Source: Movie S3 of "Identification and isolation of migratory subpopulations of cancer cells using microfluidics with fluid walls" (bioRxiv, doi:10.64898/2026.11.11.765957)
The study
The authors print dumbbell-shaped culture circuits in ordinary Petri dishes, using walls made of immiscible oil (FC40) instead of solid material. They use them to study migration of PC3 cells, a human prostate cancer line derived from a vertebral metastasis.

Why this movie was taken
It is a magnified view of one dumbbell, given as an individual example of cell behaviour in the assay. Two chambers (each about 1.8 mm x 1.8 mm) are joined by a narrow conduit (1 mm long, 0.2 mm wide). About 500 PC3 cells expressing eGFP (green, marks the cells) were seeded in the right chamber in serum-free medium and left about 3 h to attach. Medium with 20% fetal bovine serum, the chemoattractant, was then added to the left chamber (standard test protocol; the legend does not restate the condition). Phase contrast (grey) and green fluorescence are overlaid. Images were taken hourly; the printed clock runs from 0 h to 45 h and the sequence is looped three times, so the clock restarts. Scale bar 1 mm.

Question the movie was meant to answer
How do the cells' positions, movements and shapes change over time in a dumbbell with serum in the opposite chamber?

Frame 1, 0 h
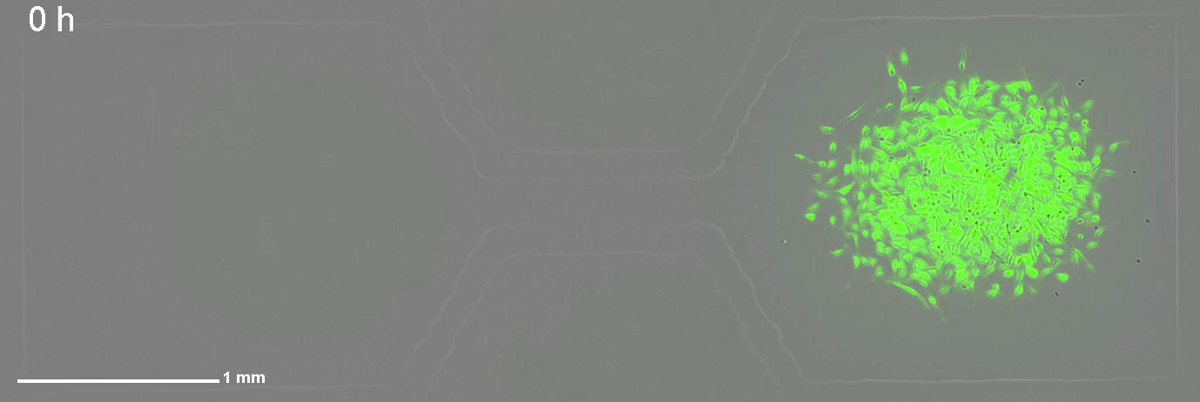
The system is a population of PC3 prostate cancer cells, a metastatic line known from other work to have weak cell-cell junctions and to crawl individually, pushing out actin-driven protrusions, gripping the substrate through integrins and pulling up the rear. The cells sit serum-starved in one chamber. Serum added to the far chamber should diffuse through the fluid conduit, carrying growth factors and lipids such as LPA that can polarise cells up a gradient, but also speed up random crawling and drive division. The gradient itself is invisible here, so the test is whether the cells move preferentially toward and through the conduit, or simply disperse from a crowded patch into free space.

At 0 h the eGFP-expressing cells form a compact, roughly round colony in the middle of the seeding chamber, probably where they settled, while the conduit and serum chamber hold none. They have already attached and spread: many in the packed core are spindle-shaped, mixed with a few much larger, flatter cells that may be polyploid. Cells at the looser rim extend thin processes, and a few stand apart on several sides, so early motility is likely but shows no clear bias toward the serum yet. Crowding leaves core cells little room to move, whereas rim cells face open substrate.

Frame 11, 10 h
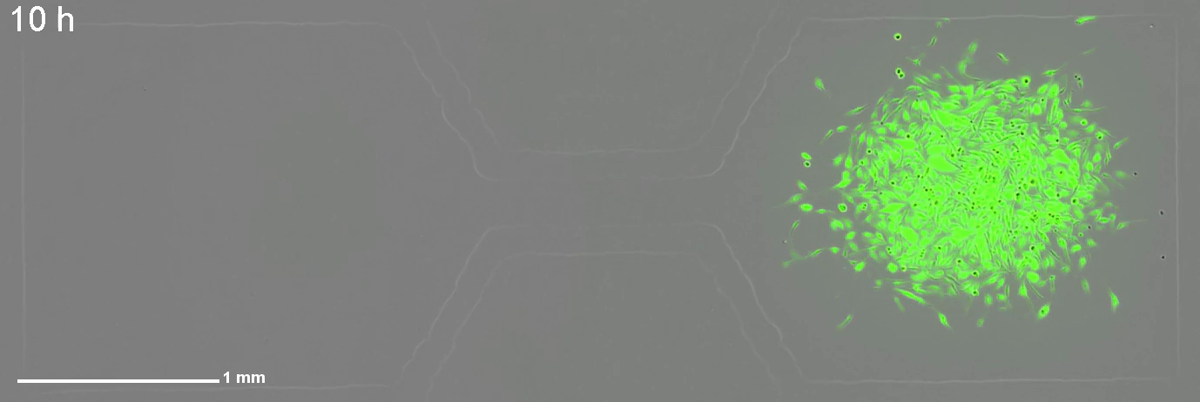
The PC3 cells are loosening at the colony rim and dividing, but they are not yet migrating as a population toward serum. Single spindle-shaped cells crawl out on several sides, including away from the conduit: one reaches the chamber's long wall by about 8 h, while the edge facing the conduit barely advances and the conduit stays empty. This fits random motility into free substrate better than chemotaxis so far. In the core, cells shuffle and close a small gap, with little net displacement.

From about 5 h, more cells round up, most conspicuously at 7–9 h, many in close pairs across core and rim. Paired rounding suggests mitosis, though some single rounded cells could be dying or poorly attached. Cells leaving quiescence usually need longer to reach mitosis, so these were probably already cycling. Serum factors may be only starting to arrive: protein diffusion over 1–2 mm takes hours.

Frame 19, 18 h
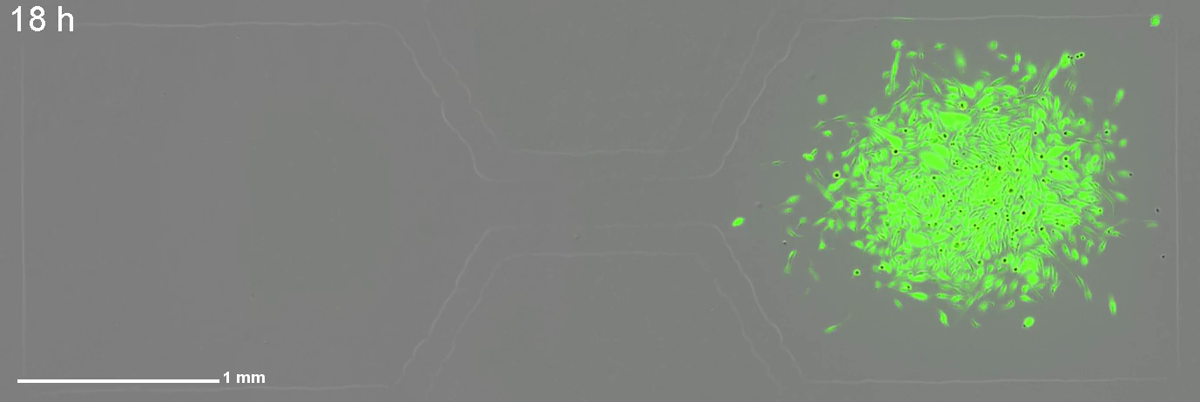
A few rim PC3 cells have switched from local exploration to persistent crawling, and one scout now arrives at the conduit mouth. From about 13 h this cell separates from the edge facing the serum and advances steadily at roughly 40–45 µm/h with a compact body, probably keeping one stable actin-rich front. Yet the cell at the long wall travels at nearly the same speed in the opposite direction, into the far corner, perhaps guided by the wall. So persistence alone does not show chemotaxis, and the rim as a whole has loosened about equally on the conduit side and on the side away from it, which gives no sign yet of a population-wide bias.

Most cells remain in the colony, where spindle-shaped cells jostle with little net displacement and the large flat cells barely move. Rounding continues throughout, and at the rim rounded pairs flatten again within about an hour. This respreading strengthens the case for mitosis over death, so division is probably helping to keep the core crowded while the rim thins outward.

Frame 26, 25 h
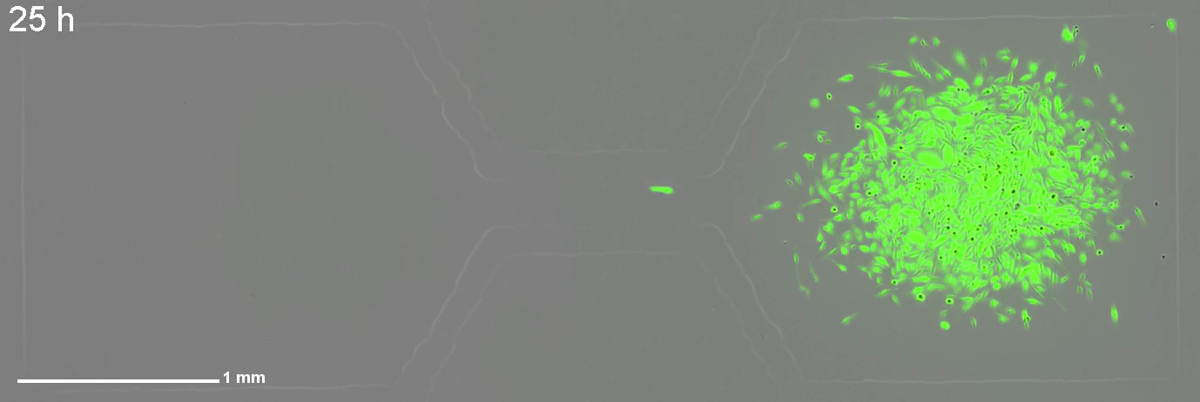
One scout PC3 cell has entered the conduit and is crawling persistently toward the serum chamber, while the population stays behind. From the mouth it covers about 0.4 mm in 7 h, roughly 55–60 µm/h and faster than before. It crosses from near one wall to the other half of the channel rather than following a wall. By 25 h its compact body has stretched along the conduit axis, suggesting strong front–rear polarity, probably from actin-driven protrusion with the rear lagging. A steeper serum gradient in the conduit could explain this, but so could confinement, which aligns many cell types, or one unusually motile cell.

The cell in the far corner has nearly stalled, probably because the oil walls block it, so its slowing cannot serve as a test of chemotaxis. A spindle-shaped follower now leads the conduit-facing rim, pointing toward the mouth, but other rim cells still scatter elsewhere. In the core, rounding continues and the large flat cells reshape with little displacement, so migration remains the work of a few individuals.

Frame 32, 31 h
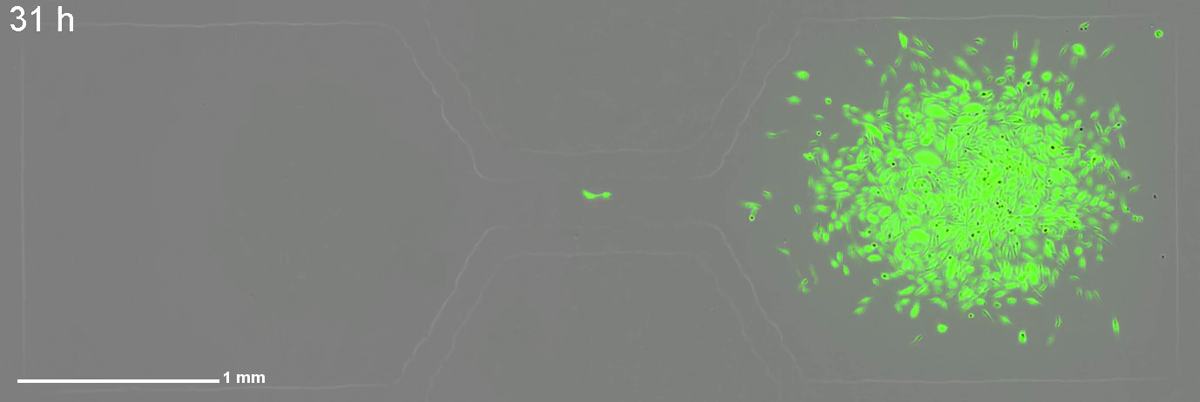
The scout PC3 cell is still advancing alone toward serum, now about midway along the conduit, but by stretch-and-contract crawling rather than smooth gliding. It covers roughly 0.3 mm in 6 h. By 28 h its front has drawn the body out to nearly 0.2 mm; at 29 h the front has pulled back about 60 µm while the rear keeps coming, so the cell halves in length with almost no net progress, then re-extends and moves faster. Probably a weakly attached protrusion gives way under myosin contraction and a new front then forms on the same side. The two-lobed shape at 31 h could alternatively be a division, or two cells in tandem; lasting separation would tell.

The follower has not repeated this run: two or three cells linger just short of the mouth, one rounded, with little net advance. Serum proximity alone therefore does not guarantee persistence. The far-corner cell has rounded and edged back slightly, while other rim cells spread on all sides.

Division is now clearer: a rounded rim cell becomes a touching pair within an hour, then respreads the next.

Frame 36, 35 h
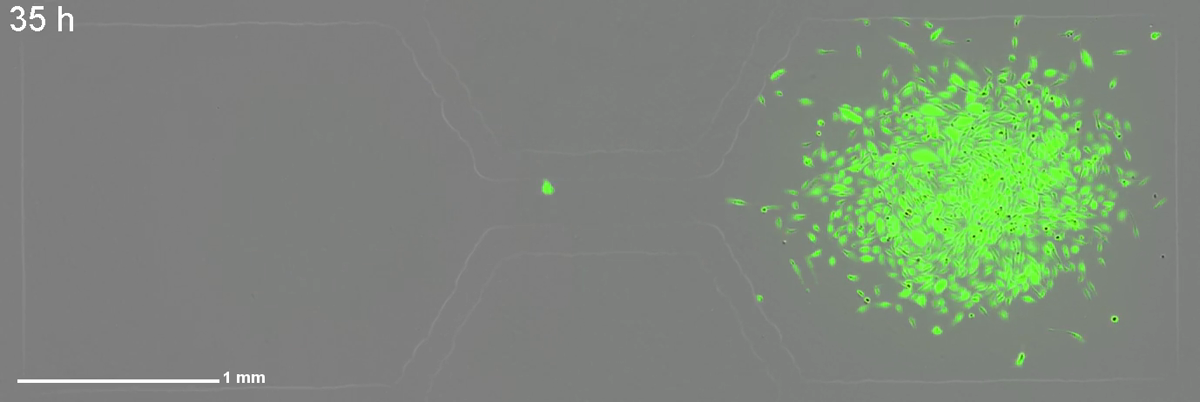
The scout PC3 cell continues alone toward the serum chamber and is now roughly three-quarters of the way along the conduit, having covered about 0.25 mm in 4 h. It keeps crawling throughout, but its heading wanders. It turns obliquely and gains little ground by 32 h, advances at roughly 100 µm/h until 34 h, then in the last hour swings almost straight across from one wall to the other, moving about 130 µm with little gain toward serum. The two lobes of 31 h have merged into one body with no lasting separation, which favours a single stretched cell over division or two cells in tandem. The compact form at 35 h therefore belongs to a fast-moving cell whose front has been re-aimed, not to a stalled one.

At the mouth, one spindle-shaped follower creeps forward at only about 20 µm/h while a companion falls behind, so cells near the same entrance respond differently. Other rim cells spread along the slanted walls and toward the long walls, and the large flat cells hardly move. Random dispersal still describes most of the population, with a lone directed outlier.

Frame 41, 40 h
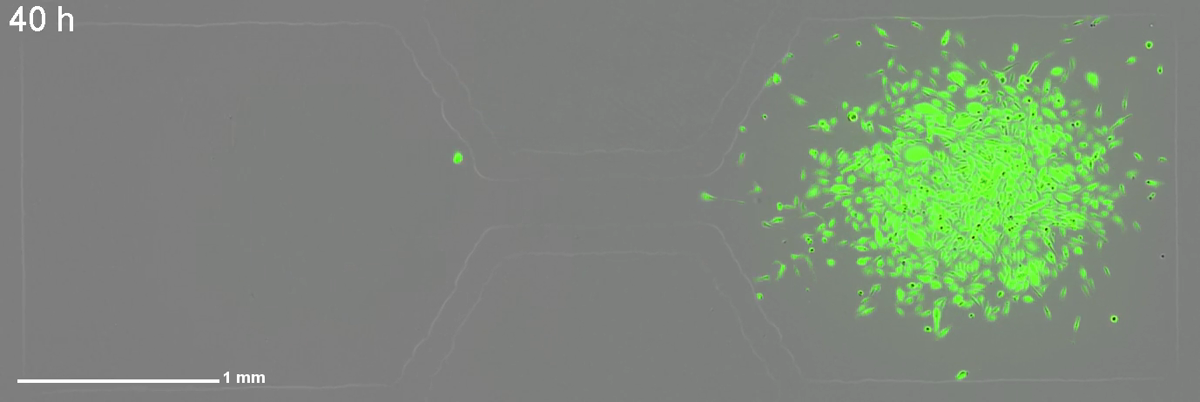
The scout PC3 cell has completed the crossing into the serum chamber, leaving the conduit at about 38 h. It moves at a sustained 100 µm/h or so, without the earlier stretch-and-pause cycles, and its body stays compact, so the short shape it took by 35 h was neither a stall nor mitotic rounding. Probably protrusion and rear release are now better matched, perhaps through stronger serum signalling or weaker adhesion. Past the exit it turns roughly parallel to the slanted wall, which could reflect a shallower gradient or guidance by the oil edge.

Wall guidance has support: another cell reaches the seeding chamber's long wall by 36 h, then tracks it at about 60 µm/h. That path leads toward the conduit side, so direction alone cannot prove chemotaxis.

The follower pauses, then enters the mouth at about 35 µm/h, trailing a long thin tail, so its rear lets go slowly. In the colony, a large elongated cell rounds up at 38 h and is still round at 40 h. Two to three hours is too short to tell mitosis from detachment or death.

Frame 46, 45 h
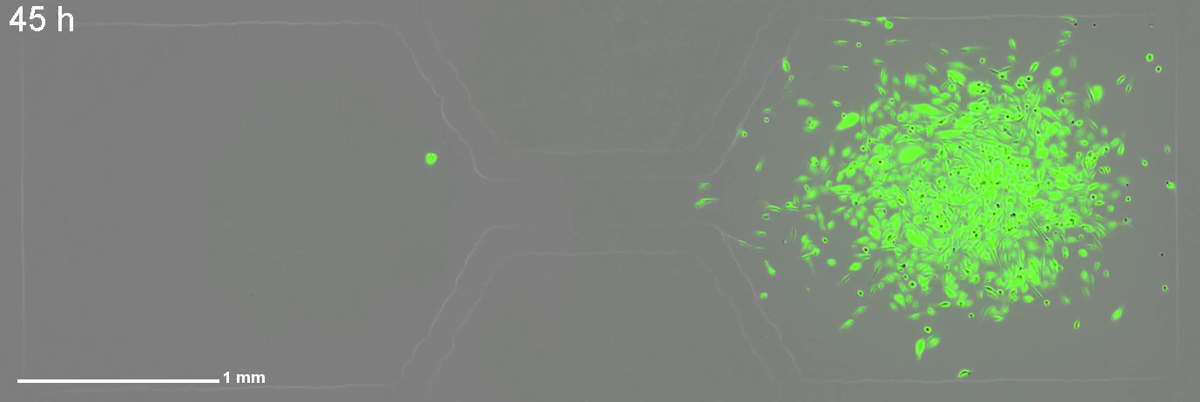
The scout PC3 cell remains the only one in the serum chamber, where its run weakens. After one more hour beside the slanted wall, it turns away by 42 h and heads into the open chamber. Wall guidance alone therefore cannot explain its path. It covers about 40–60 µm/h until 44 h, roughly half its conduit speed, then slows to about 25 µm/h as a rounded body at 45 h. Inside a serum-rich chamber the gradient is probably shallow, so polarity may fade; preparation for mitosis could also explain the rounding.

The follower gains only slightly until about 43 h, then slips back, so its front never becomes stable. A second cell follows the slanted wall to the mouth, and another stretches thinly along the opposite wall, so walls can also deliver cells there by guidance.

The colony's centre has not moved, but its rim is no longer even: the conduit-facing side now reaches about 0.1 mm farther than the opposite side, a difference that was negligible at 18 h. A weak pull toward serum would fit, but so would channelling by the slanted walls. With one crossing in 45 h, population-wide chemotaxis is unproven; a no-serum comparison is needed.

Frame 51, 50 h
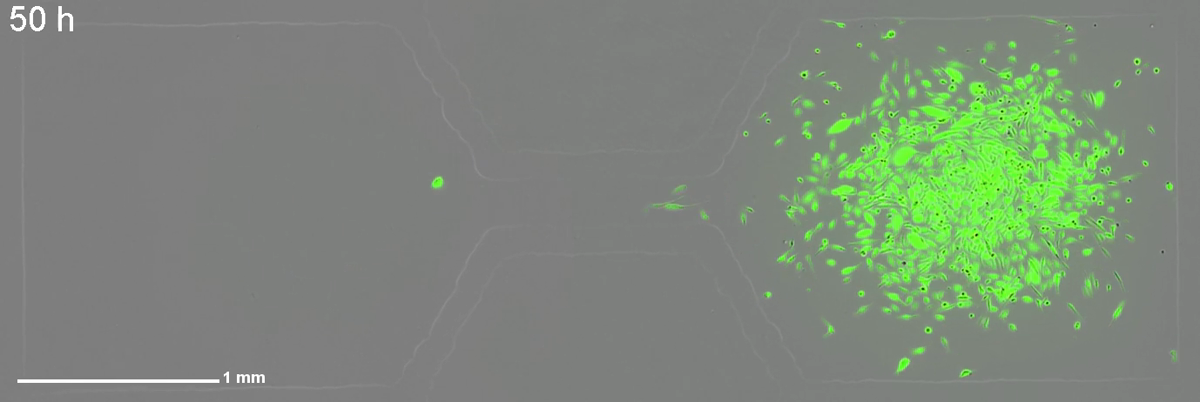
More PC3 cells are now committing to the conduit, so the crossing is no longer the work of a single outlier. The first follower reverses its earlier slip and advances about 0.18 mm, roughly 35 µm/h, stretching along the conduit axis as the scout did in this region. It is overtaken: the narrower cell that came in beside it along the slanted wall draws level by 47 h and leads by 50 h, at roughly 55 µm/h. A third cell, arriving along the same wall, is inside by 49 h, and a fourth reaches the entrance from the opposite side. Later entry fits rising serum in the seeding chamber, but wall guidance and a growing supply of dispersed rim cells could produce it too.

The scout stays compact and moves only about 25 µm/h, sideways toward the conduit axis rather than deeper into serum. Five hours without visible division weaken the idea of mitotic preparation. It probably has lost stable polarity in a shallow gradient, though drift of a loosely attached cell is possible.

In the colony, rounded cells become more frequent, and small gaps begin to open in the core.

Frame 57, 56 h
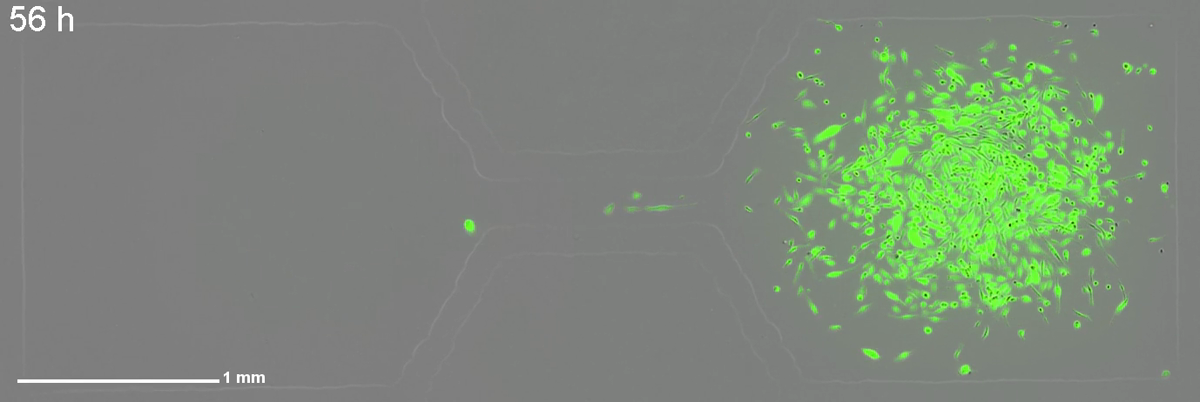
The conduit now carries a small stream of PC3 cells toward serum, led by newer arrivals rather than by the first follower. The cell that came in along the slanted wall passes the others and leads from about 54 h, covering roughly 0.35 mm in 6 h, near 58 µm/h and as fast as the scout was here. The one that entered from the opposite side gains ground almost as quickly. The first follower, although the most stretched, advances only about 50 µm, and the narrow cell that led at 50 h also nearly stalls. So each cell probably crawls on its own front, and elongation does not predict progress.

The scout speeds up from about 25 to 75 µm/h, which favours renewed crawling over drift. It crosses in front of the conduit opening to the exit corner opposite the one it left by. Most of this run is sideways, with about 0.15 mm back toward the conduit, so this cell is not tracking serum now; local serum may be nearly uniform.

Spindle cells in the core still align in curved arrays, but the core is thinning, and rounded cells multiply across the colony. Mitosis alone would be an unusual explanation for so many together, so loss of adhesion or stress is likely to contribute.

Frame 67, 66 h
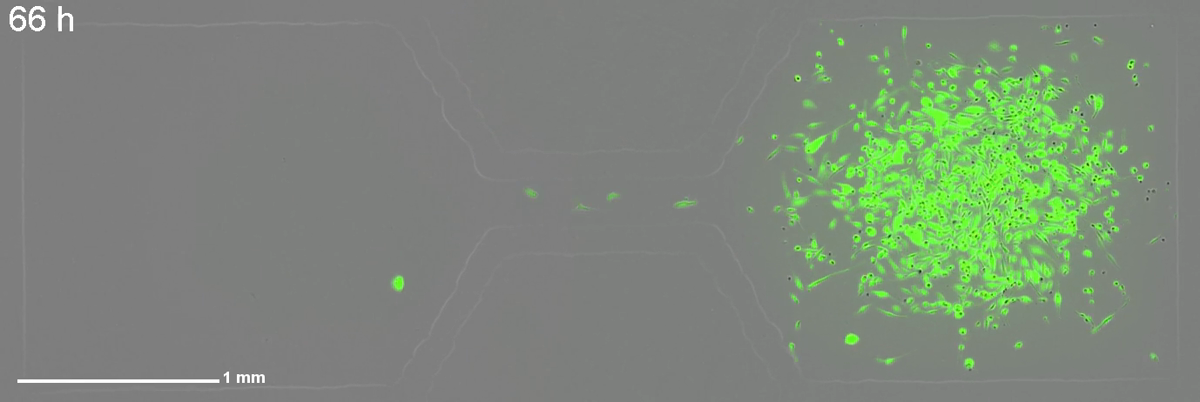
The conduit cells no longer share one behaviour: the front PC3 cell makes a persistent run toward serum while the rearmost retreats. Until about 61 h the leading cells mostly pause and change order, so a former follower may now lead. One then advances along a conduit wall at roughly 65–85 µm/h, ending about 0.2 mm from the exit. Two cells behind it gain ground more slowly, but the last, the original follower, slips back about 0.1 mm between 58 and 66 h. Opposite movements in one channel argue against bulk flow and suggest that each cell stabilises or loses its own front.

The scout turns back into the serum chamber, running beside the slanted wall at about 100 µm/h until 59 h, then leaving it and slowing to 20–30 µm/h. It thickens briefly at 57–59 h but does not divide. Its earlier crossing of the opening therefore looks like wandering in near-uniform serum.

The largest change is in the colony: rounded cells increase by about half and bright gaps open through the core. Rounded cells now often stay round for three hours or more, and small, dark, non-fluorescent bodies accumulate. That fits stress, detachment or death better than mitosis alone; nutrient exhaustion is one possible cause.

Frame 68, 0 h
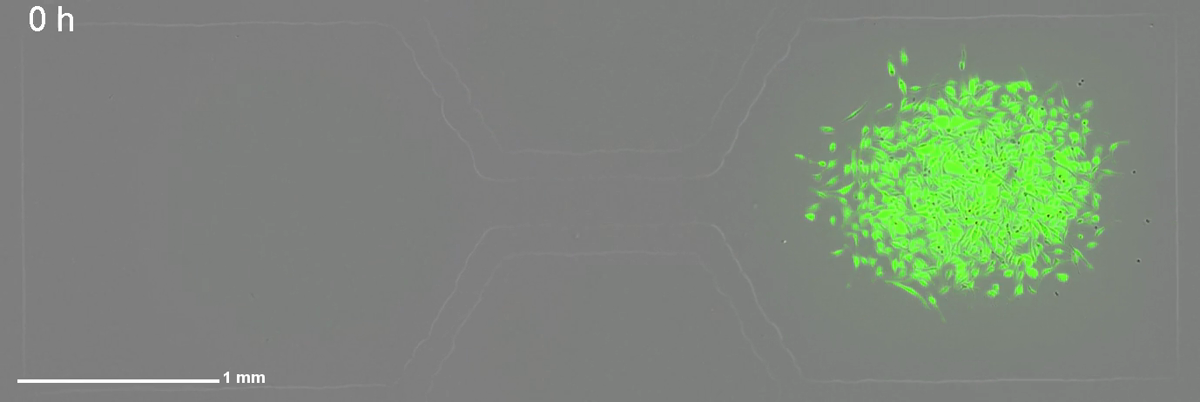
The cells have not travelled back. The clock has restarted at 0 h, so this is the same PC3 colony before migration, with the conduit and serum chamber empty again. The last time point was 66 h, so the recording runs past the stated 45 h.

Setting the start beside 66 h shows the net outcome. Only about five cells, roughly 1% of those seeded, lie in the conduit or serum chamber, while the colony's centre has hardly shifted toward serum. Its rim has spread on all sides, but by about 0.2 mm toward the conduit against about 0.1 mm on the opposite side. That fits mainly random dispersal with a weak bias toward the conduit, from serum or from the shape of the chamber, plus a small directed or wall-guided minority.

The core starts tightly packed with few rounded cells. By 66 h about a quarter of it has opened into gaps or thin cells, rounded cells are three to four times as common, and dark bodies lie throughout the colony. Cell death or detachment probably offsets some of the division, although individual cells cannot be counted in the crowd.

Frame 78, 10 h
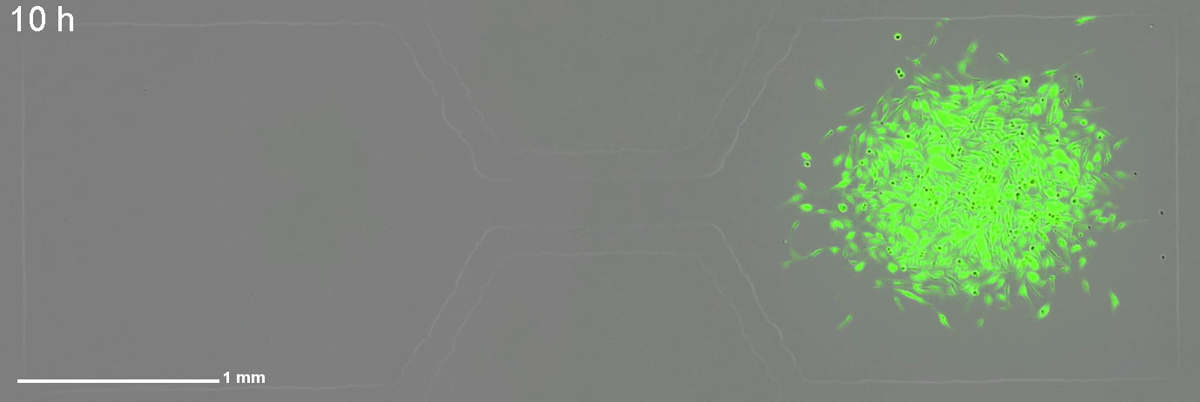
This loop replays the first 10 h, so it is the same experiment, not independent support for the early pattern. The PC3 cells are again dividing and scattering without a serum bias. Rounding swells at about 7–8 h and eases by 10 h, across core and rim alike, not first on the conduit side. That pattern fits recovery from seeding in already cycling cells better than a serum front arriving.

Many rounded cells appear as paired dark spots, and about three-quarters are gone within three hours, as expected for mitosis. Rounding here is thus briefer than in the late colony, although some of the late rounded cells may also be dividing. Still, one spindle-shaped rim cell near the long wall rounds by 5 h and stays round and in place through 10 h, rather long for normal mitosis, so arrest, death or poor adhesion is likelier.

Another cell crawls to that wall by 8 h, then follows it away from the conduit at about 50 µm/h, showing that persistent wall-guided movement needs no pull toward serum.

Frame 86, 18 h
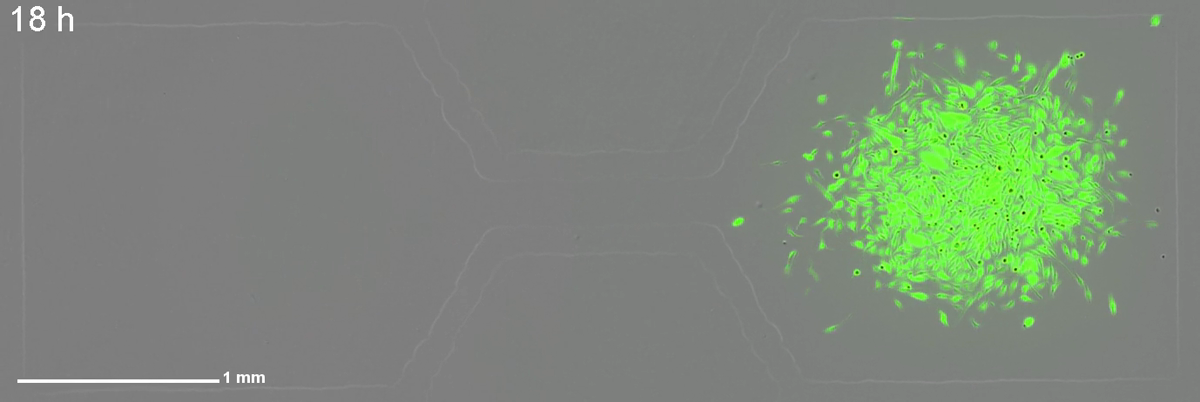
This is a replay of 10–18 h, and it sharpens how PC3 cells sustain persistent crawling: two cells move in opposite directions with nearly matching speed. From 13 h the scout leaves the rim and heads toward the conduit at about 45 µm/h, while the cell already on the long wall follows it into the far corner at about 42 µm/h. Because neither pauses much between hours, both have probably stabilised a front. Serum therefore need not set the speed, though it may still bias direction.

The rim cell I suspected of arrest or death stays round to 15 h, about ten hours in all, but by 16 h a flatter fluorescent cell occupies that spot, so prolonged rounding with recovery is now plausible, if it is the same cell. Conversely, a dark pair beside a stretching rim cell, present from the very start, persists to 18 h and moves slowly outward with that cell, whereas other rounded pairs respread within hours. Pairing alone is thus poor evidence for division, and this one is probably debris or a dead cell carried by its neighbour.

